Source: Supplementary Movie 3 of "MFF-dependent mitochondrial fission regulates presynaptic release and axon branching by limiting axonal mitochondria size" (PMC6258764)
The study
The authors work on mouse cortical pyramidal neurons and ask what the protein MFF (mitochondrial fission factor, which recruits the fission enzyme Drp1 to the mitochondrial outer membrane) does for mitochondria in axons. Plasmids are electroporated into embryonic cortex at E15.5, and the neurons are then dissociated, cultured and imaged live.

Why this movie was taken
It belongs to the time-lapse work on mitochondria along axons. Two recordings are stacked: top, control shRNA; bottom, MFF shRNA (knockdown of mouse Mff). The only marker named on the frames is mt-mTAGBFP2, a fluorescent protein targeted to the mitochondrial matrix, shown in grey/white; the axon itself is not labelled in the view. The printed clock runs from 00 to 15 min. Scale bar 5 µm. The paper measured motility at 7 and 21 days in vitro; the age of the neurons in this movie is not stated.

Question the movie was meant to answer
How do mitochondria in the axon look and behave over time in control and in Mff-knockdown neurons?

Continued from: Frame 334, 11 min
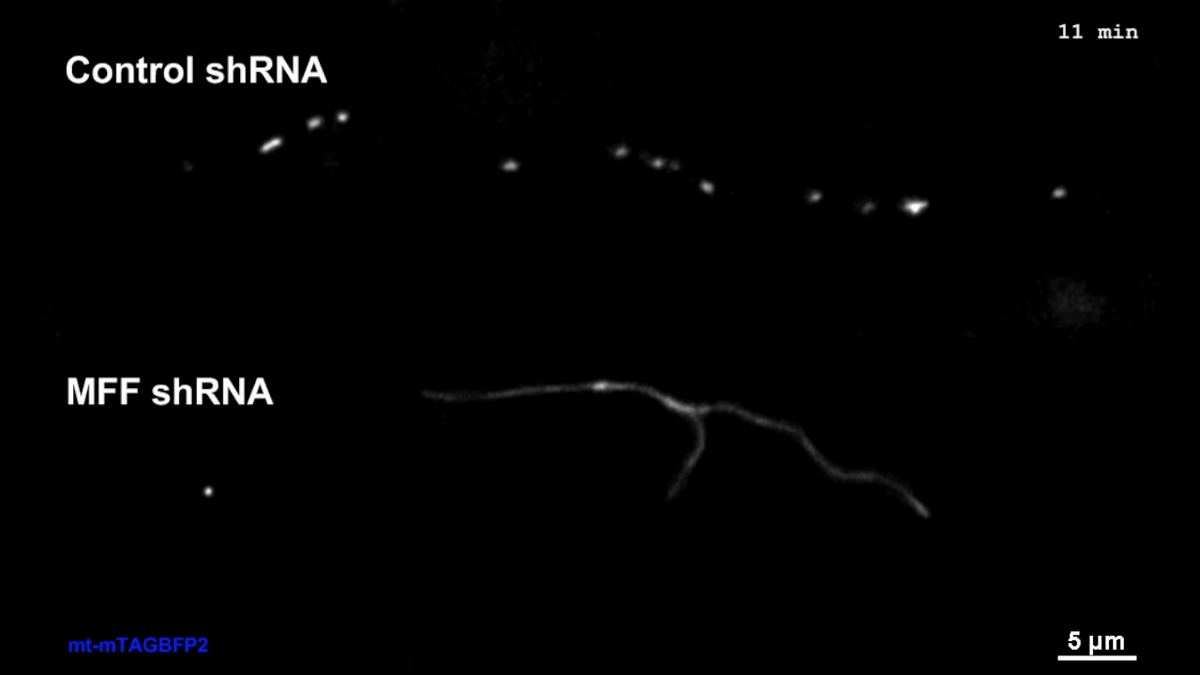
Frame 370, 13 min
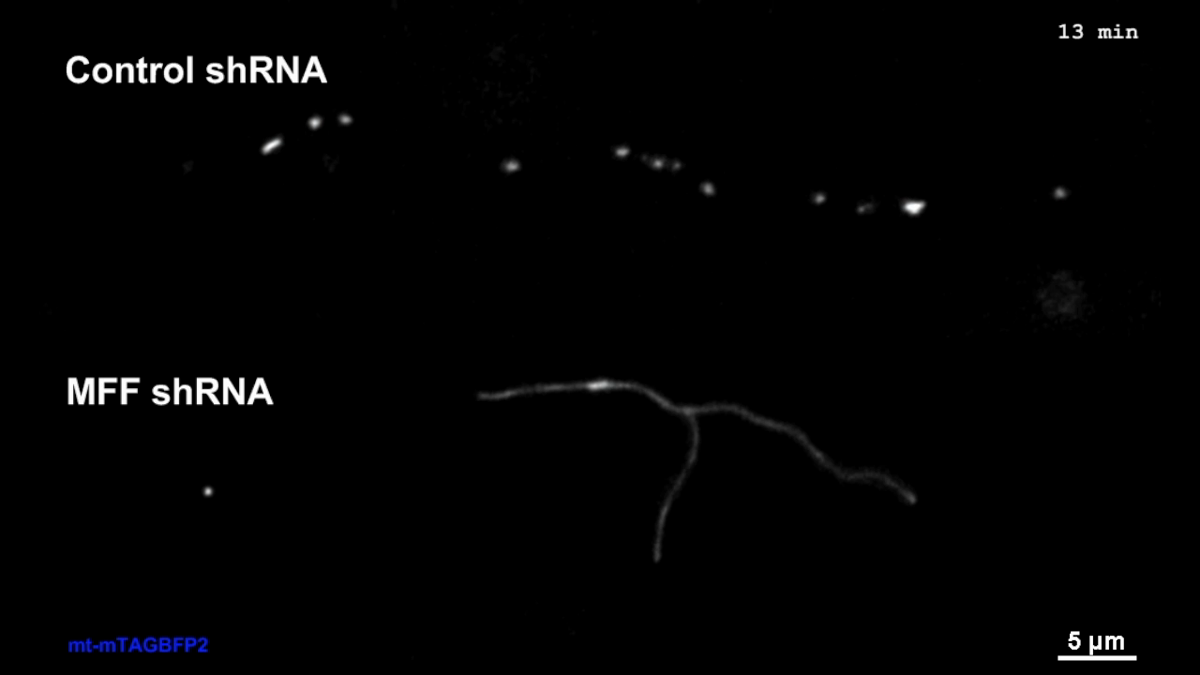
In the MFF-knockdown axon, motors push a matrix tubule about 4 µm deeper into the probable branch. The branch tip creeps early, then gains over 2 µm in a late burst. The near end advances almost 3 µm, slips back nearly 2 µm, then recovers late, for a net gain just under 4 µm.

These similar net advances suit a single long organelle, but the last bright overlap at the turn fades to nothing as the tip advances. The branch now holds about 10 µm of tubule, close to the ~11 µm traveller's length, so the traveller may have slid off the first tubule into the branch. I can no longer favour one long organelle; fusion that evened out the marker is also possible.

The bright spot stays put while the tubule moves, so it is probably a small docked mitochondrion rather than a thickening. A narrow gap separates the stub from the long neighbour, then closes as the neighbour slides about 1 µm inward, so their earlier contact was probably not fusion.

Control mitochondria remain short and docked.

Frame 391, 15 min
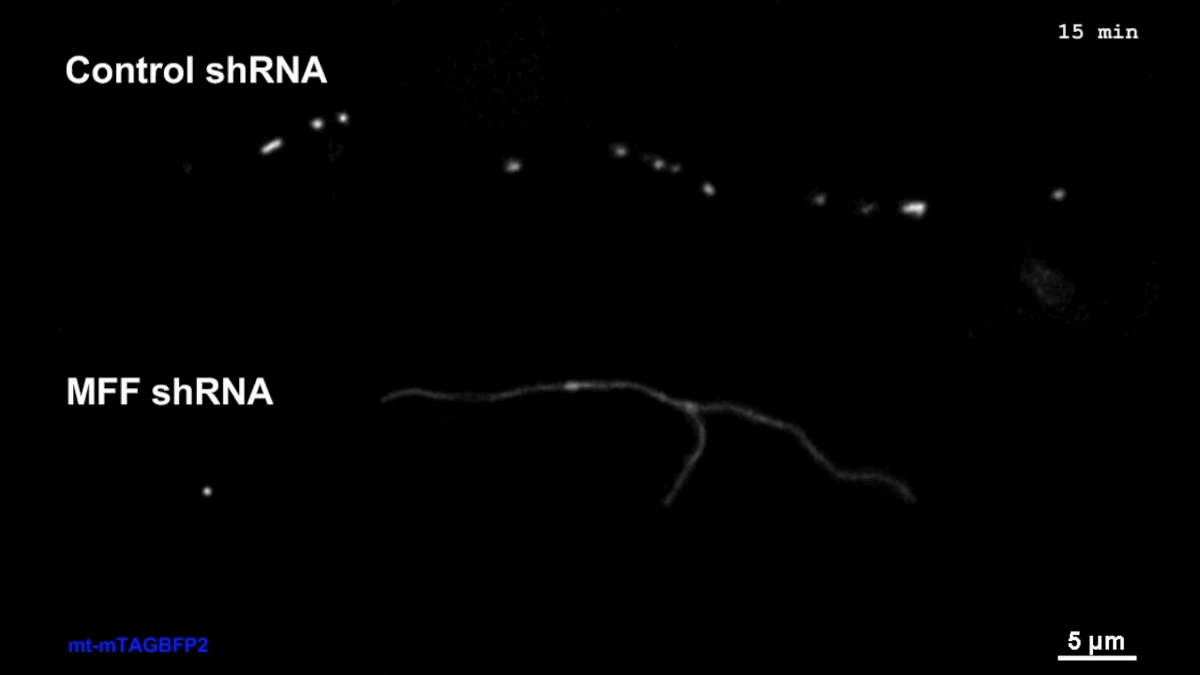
In the MFF-knockdown axon, motors or elastic recoil draw the long matrix tubule back out of the probable branch. Both ends creep at first. The near end then accelerates and the branch tip follows late, for net shifts of about 6 and 3.5 µm. The linked retreat suits one long organelle or two fused ones. Because the near end leads, the continuous span also grows, from about 24 to 27 µm, as stretching or the sliding apart of overlapping organelles would do. A dim stretch behind the near end does not support stretching: it lies where the ~11 µm traveller also blurred on its way in, and the tubule is brighter again beyond it, so the axon is probably out of focus there. The bright spot moves nearly 2 µm the same way late on, so my reading of it as docked looks wrong: it may be a thickening, residual overlap or a small mitochondrion dragged along. The long neighbour stays in contact at the turn, where fusion remains undecided.

Control mitochondria remain short and docked. Across these two axons, reduced MFF goes with very long mitochondria that can still travel; reduced fission probably explains their length, although no clear division was seen in either axon.

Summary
Axonal mitochondria get their length from the balance of fusion and fission, and their position from microtubule motors and docking. MFF recruits Drp1 for fission. The control axon keeps many separate mitochondria, mostly about 1 µm long, from 00 to 15 min. Most hold position, but between about 03 and 06 min one traveller passes many docked neighbours and leaves the field. Most of them stay in place; one small organelle is probably dragged about 4 µm and dropped, and another steps back about 1 µm afterwards.

The knockdown axon already carries long matrix tubules at 00 min, so the form arose before imaging. Motors probably drive what follows. A ~6 µm mitochondrion slides along a long neighbour, parts from it by 02 min, rejoins it around 04–05 min and parts again by about 06 min. An ~11 µm mitochondrion enters by 02 min, at up to about 0.5 µm/s, and lies alongside another tubule by 04 min. From 06 min, matrix extends into a probable branch, then advances and retreats until 15 min. Bright overlaps appear and disappear, mostly as separate organelles sliding past one another would produce. I saw no clear division, and a single marker cannot settle whether the tubules at the branch fused.

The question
The movie answers partly. Control mitochondria are short, scattered and mostly docked, with occasional transport. Knockdown mitochondria are several to over ten µm long, yet still move and reverse. The 00 min frames show the length difference clearly; 02, 04 and 06 min show long organelles moving; 15 min shows that the difference persists. Reduced MFF-dependent fission probably explains the length, but fission was not seen or measured, and overlaps blur individual lengths. One axon of each kind cannot establish whether motility is changed. Neither knockdown level, rescue, neuronal age nor mitochondrial function is shown here.

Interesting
Long knockdown mitochondria overlap for a minute or more and then separate (00–06 min), so contact may not be enough for fusion. I am fairly confident of the separation of the ~6 µm organelle, but brief matrix exchange is possible. Fusion itself is not abolished by the knockdown: in the study's companion photoconversion movie, two knockdown mitochondria slide past each other, join, and even out their matrix markers over about four minutes. Converting the matrix of the ~6 µm organelle alone would show whether its passing contacts exchange any matrix.

A long tubule enters a probable branch and repeatedly slips back (06–15 min), its continuous span reaching about 27 µm. Opposing motors may stretch it across a junction, overlapping organelles may slide apart, or two may have fused; I am moderately sure of the coupled movement and unsure of its cause. Labelling axon, microtubules and single mitochondria, then inhibiting kinesin or dynein, could separate these.

A small dot persists beside the passing ~11 µm mitochondrion (00–15 min). If it is a mitochondrion in the same axon, short organelles may escape MFF loss or arise through other Drp1 receptors, which include Fis1 and MiD49/51 [PMC10923867]. My confidence is low. An axon label, and depletion of Fis1 or MiD49/51 alongside Mff, would test this.

